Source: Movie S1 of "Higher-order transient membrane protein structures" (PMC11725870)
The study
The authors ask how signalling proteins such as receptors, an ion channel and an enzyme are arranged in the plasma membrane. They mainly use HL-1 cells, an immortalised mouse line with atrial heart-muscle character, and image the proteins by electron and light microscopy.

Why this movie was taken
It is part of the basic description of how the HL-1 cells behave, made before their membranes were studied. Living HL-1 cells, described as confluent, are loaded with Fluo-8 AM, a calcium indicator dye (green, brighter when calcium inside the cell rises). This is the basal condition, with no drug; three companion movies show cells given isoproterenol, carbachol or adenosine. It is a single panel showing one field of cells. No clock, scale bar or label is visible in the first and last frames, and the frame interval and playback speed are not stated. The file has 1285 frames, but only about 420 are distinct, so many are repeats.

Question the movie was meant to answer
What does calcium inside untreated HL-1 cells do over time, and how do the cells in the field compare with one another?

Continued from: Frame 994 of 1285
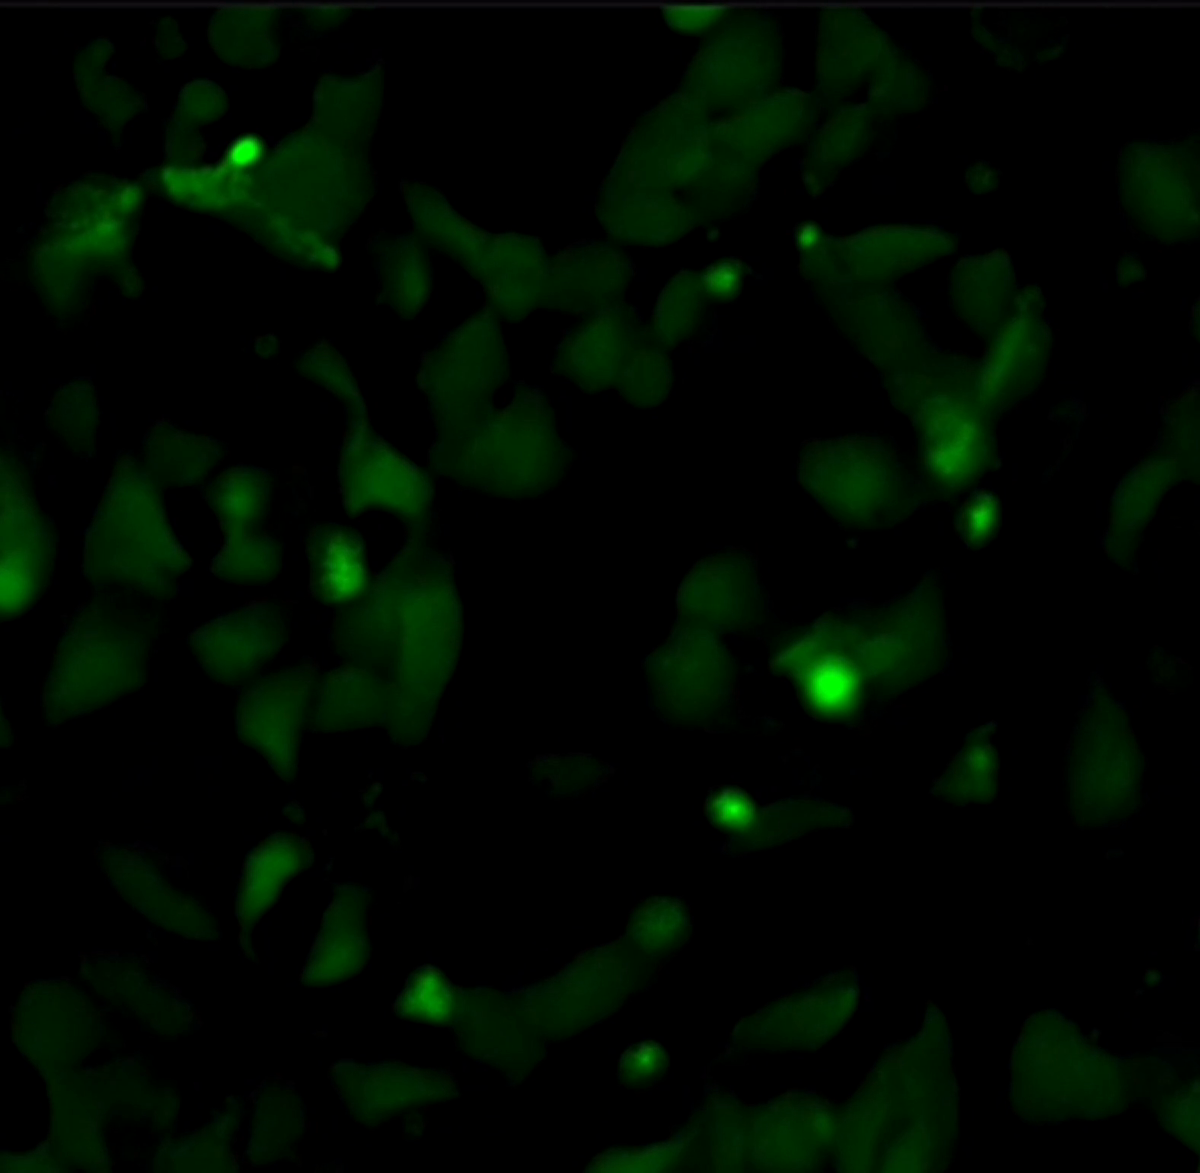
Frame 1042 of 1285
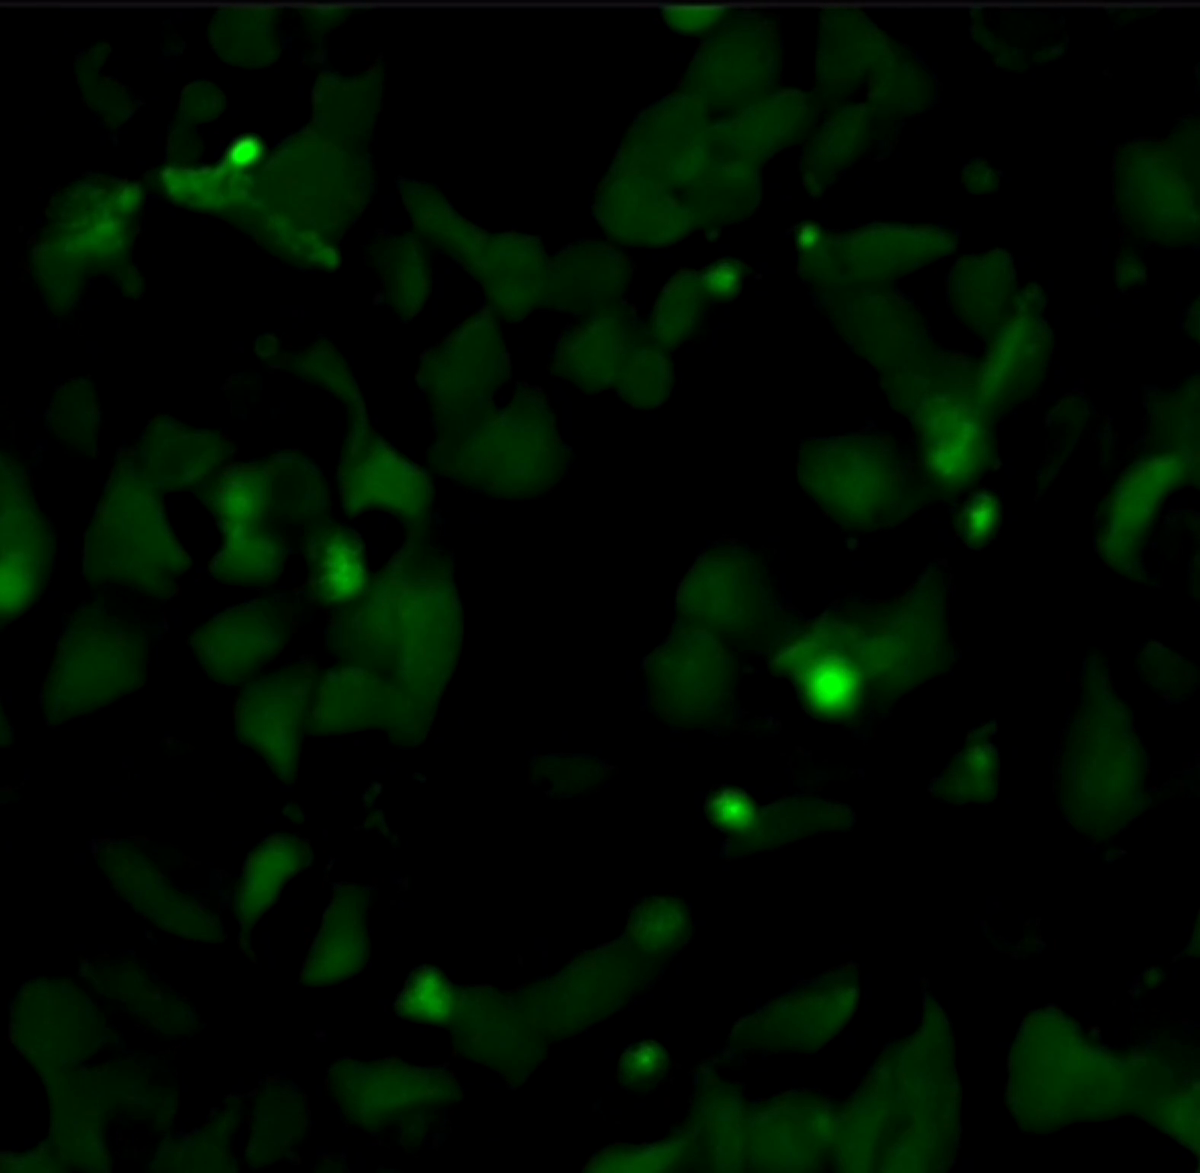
The bottom-left HL-1 cells fire alone a third time while the rest of the field finishes clearing the eighth rise, and a ninth main rise then sweeps in from the right edge. The bottom-left rise is weaker than before, about 24%, and comes about 118 movie frames after the last. Some 25 frames later the crescent-shaped cell, shrunken to a thin remnant, jumps in brightness with the lower-right group and the thin faint cell beside it. Moments afterwards the low-signal cell in the upper central cluster and the cells around the left-hand pair brighten, and the faint cell beside the pair reappears mainly as a rim. The upper-left corner cells are still falling, as is the diffuse signal below the granular cell.

The right-to-left order is that of the seventh and eighth rises, with onsets at most about 12 frames apart in a cycle of roughly 120. Such short, repeatable delays favour gap-junction spread across the upper field. The delay from the bottom left to the right edge is also nearly constant, at 21 to 25 frames, so the two sites are probably linked outside the field or share a driver, although weakly coupled pacemakers could also stay locked.

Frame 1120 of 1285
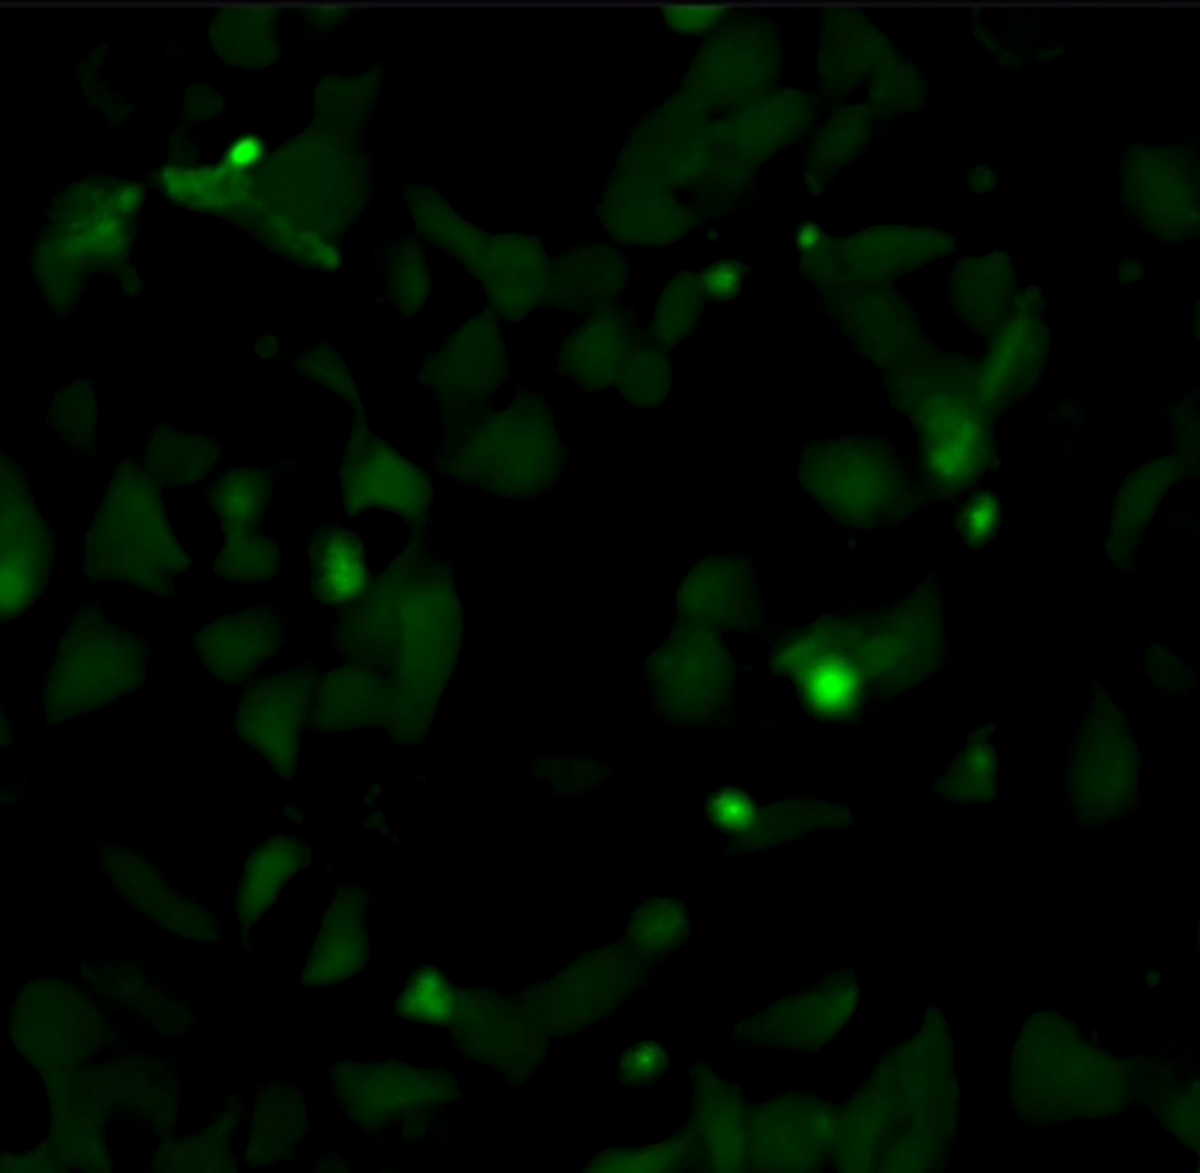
The ninth calcium rise finishes crossing the HL-1 layer early in this interval, and most responsive cells then spend the rest of it clearing calcium. Only at the very end do the bottom-left cells start to brighten alone again, about 114 movie frames after their last solitary rise. The diffuse Fluo-8 signal below the far upper-left granular cell returns only after the cells around the left-hand pair have already brightened, then drains away. This late activation repeats the eighth rise and fits the end of a stable conduction path across the upper field, although locked local pacemakers could give the same order. The rise there is weaker than in earlier cycles.

The faint cell beside the pair loses its rim-and-dark-centre pattern and becomes more even as it starts to dim, as expected if calcium equilibrates into the nucleus while SERCA and the exchanger lower it in the cytosol. It soon drops below visibility.

The crescent-shaped cell ends slim and dim, and the thin cell beside it is almost lost. The compact bright cell beside the pair keeps its spots as it fades, again consistent with trapped dye.

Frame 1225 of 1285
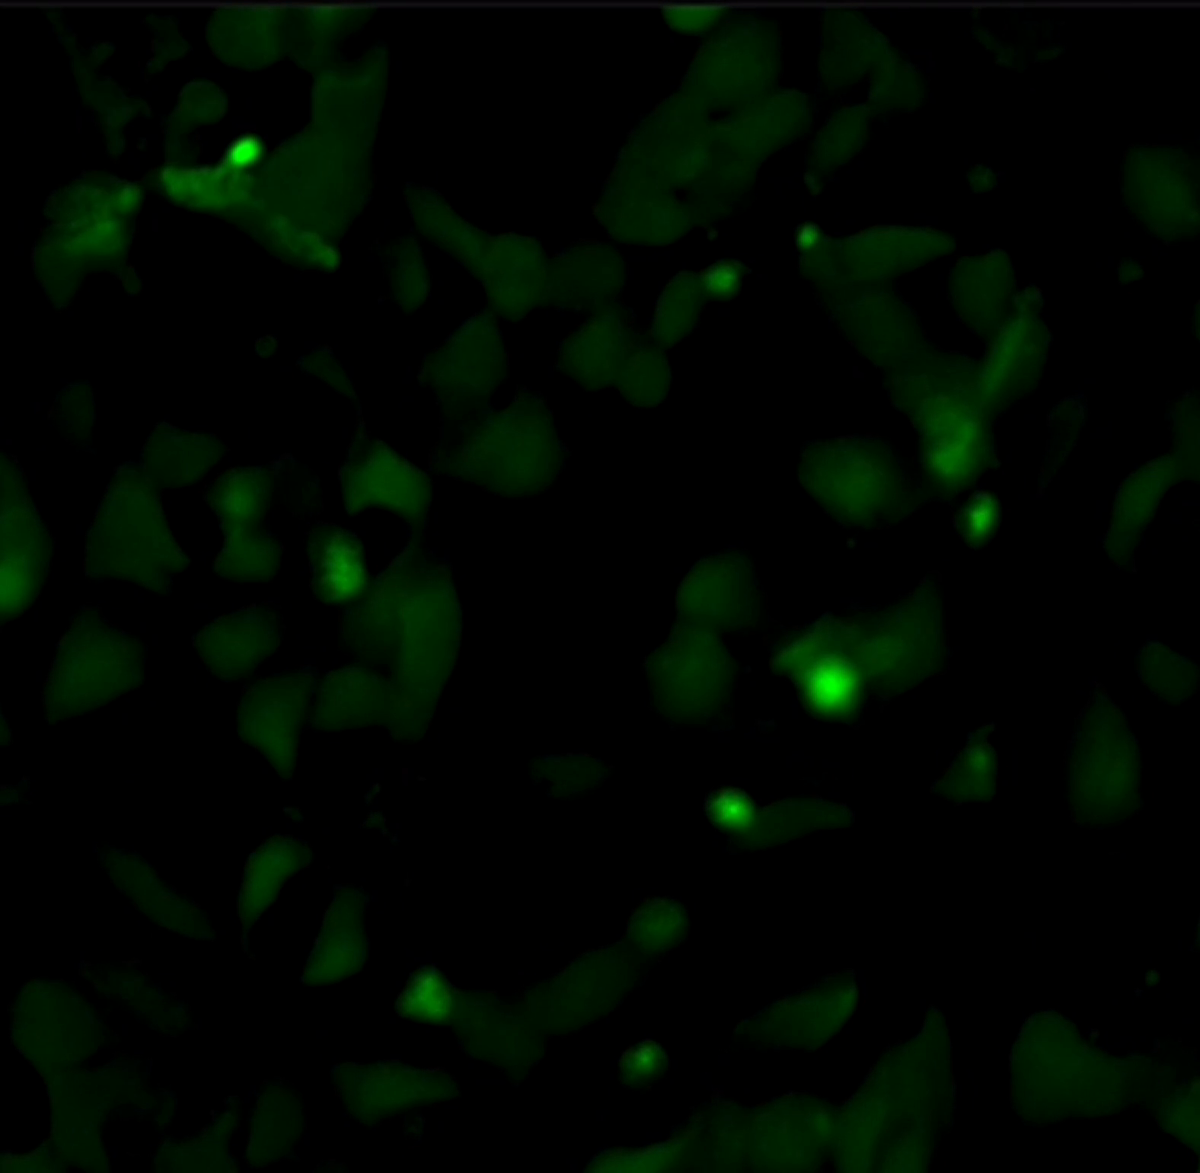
The tenth calcium rise enters the HL-1 layer from the right but dies out partway across the left. The bottom-left cells complete another early solitary rise; about 24 movie frames after it began, the crescent-shaped cell, lower-right group and pear-shaped cell brighten, 114 frames after their previous onset. The upper central edge follows, and some 12 frames behind the right edge the paired cells rise by nearly half and the faint cell beside them reappears. The spindle-shaped cell lower down rises modestly. The triangular cell beside the pair, the slender extension and the upper-left corner show no matching jump and keep clearing.

Conduction therefore probably failed beyond the paired cells, through weak gap-junction links or incompletely recovered cells. In HL-1 monolayers, blocking gap junctions with carbenoxolone can cause such conduction block [PMC3938655].

At the end the upper-left corner cells and the large cell's upward arm brighten first, about 180 frames after their last rise, and the faint cell is just reappearing. The upper left, formerly last, now leads. A second pacemaker freed by the block would explain this, though a detoured wave would also fit; membrane voltage is not measured.

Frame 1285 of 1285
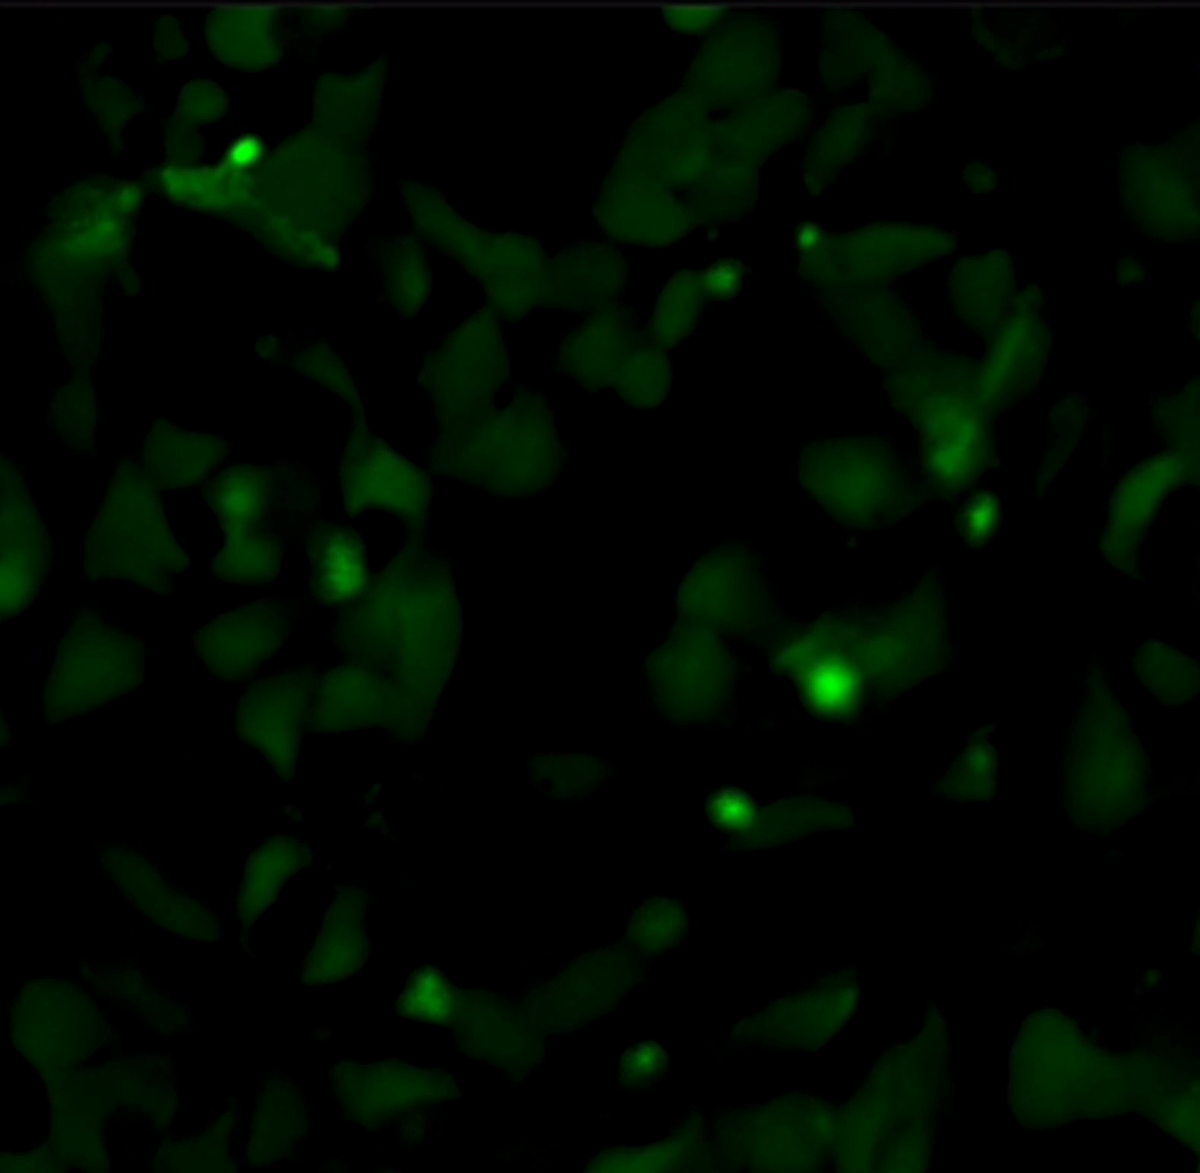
Three parts of the HL-1 layer now fire in a changed order. The upper-left corner had already brightened; Fluo-8 signal then jumps around the left-hand pair and in the slender extension, and about 9 movie frames after the corner the bottom-left cells rise. The paired cells fire only about 72 frames after their previous rise, so they respond to both activation routes. The left's wave weakly raises an upper central cell and stops, and the crescent-shaped cell stays dim. It then fires with the lower-right group and the pear-shaped cell about 30 frames after the upper left, 114 frames after its previous onset. The left shows no clear new jump after the right fires; it may still be refractory.

The right keeps its spacing, which fits a rhythm not reset by the upper left. However, it also fires 24 frames after the bottom left, as in the four preceding cycles, so a link outside the field between these two sites cannot be excluded. A separate upper-left pacemaker remains likely, with conduction across the middle of the field failing in both directions.

Untreated HL-1 cells thus cycle calcium repeatedly, usually in near synchrony but from more than one site, with coupling that can lapse.

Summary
Untreated HL-1 cells cycle calcium spontaneously. Fluo-8 signal jumps, then drains over most of each cycle, as expected of brief entry and store release followed by SERCA and exchanger clearance, though none of these was tested. The right-edge group rises eleven times, near frames 10, 115, 241, 367, 490, 613, 787, 910, 1030, 1144 and 1258: 105 to 126 frames apart, with one pause of about 174. In the first nine rises the upper and middle left followed the right within about 6 to 18 frames, which favours gap-junction spread. From frame 766 the bottom-left cells fired on their own, 21 to 26 frames before the right edge in each cycle. At the tenth rise the wave reached the paired cells at the left (frame 1156) but not the upper left, which fired alone at frame 1225 and then led the left side.

The fall between rises is mainly calcium removal in the dim responders, but many brighter cells also fade over the whole movie, so slow bleaching, dye loss or falling resting calcium is present. The brightest cell sits at the top of the display range for more than half of the movie, so its steadiness there says little.

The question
The movie answers this partly. Calcium clearly oscillates without drug: the right edge and the left-hand pair rise eleven times and the upper left ten. The bottom left also rises ten times, after an activation that probably just preceded the movie. Cells mostly rise in close sequence, right before left (frames 367–448, 490–571 and 1042), but the bottom left leaves this sequence from frame 766 and the upper left after frame 1144. Bright central cells take part with small relative rises of about 10 to 50% in the earlier cycles, and the compact cell beside the pair shows steps of only a few per cent, which its neighbours' signal might cause. Relative timing is therefore well supported, to about three frames. Absolute rate, calcium concentration and true amplitude differences are not, because the frame interval is unknown and Fluo-8 is not ratiometric. The cause of synchrony is inferred, since neither voltage nor coupling was measured.

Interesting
First, the bottom-left cells became early starters from frame 766, yet stayed 21 to 26 frames ahead of the right edge for five cycles. A link or common source outside the field explains so fixed a delay better than two free pacemakers; in HL-1 clones the natural pacemaker lay at the monolayer's edge [PMC3938655]. Confidence is high in the timing, moderate in the link. A wider field with voltage imaging would test it.

Second, conduction probably failed between the paired cells and the upper left at the tenth rise. The upper left then waited about 180 frames, close to the long pause of 174, as expected of a slower escape pacemaker. I am moderately confident of the block and less sure of the pacemaker. Local pacing, carbenoxolone, HCN block (ivabradine) or ryanodine could separate weak coupling, membrane pacing and store-based pacing.

Third, cells fade unequally: the resting signal of the cell at the top right is almost lost by frame 955 and upper central cells dim greatly, while a cell just right of centre hardly changes and still fires. Unequal fading suggests dye leakage, or initially high calcium returning toward rest, beyond uniform bleaching. The fading is certain, its cause is not. A ratiometric dye, a calcium-insensitive co-dye and a viability stain would distinguish these.

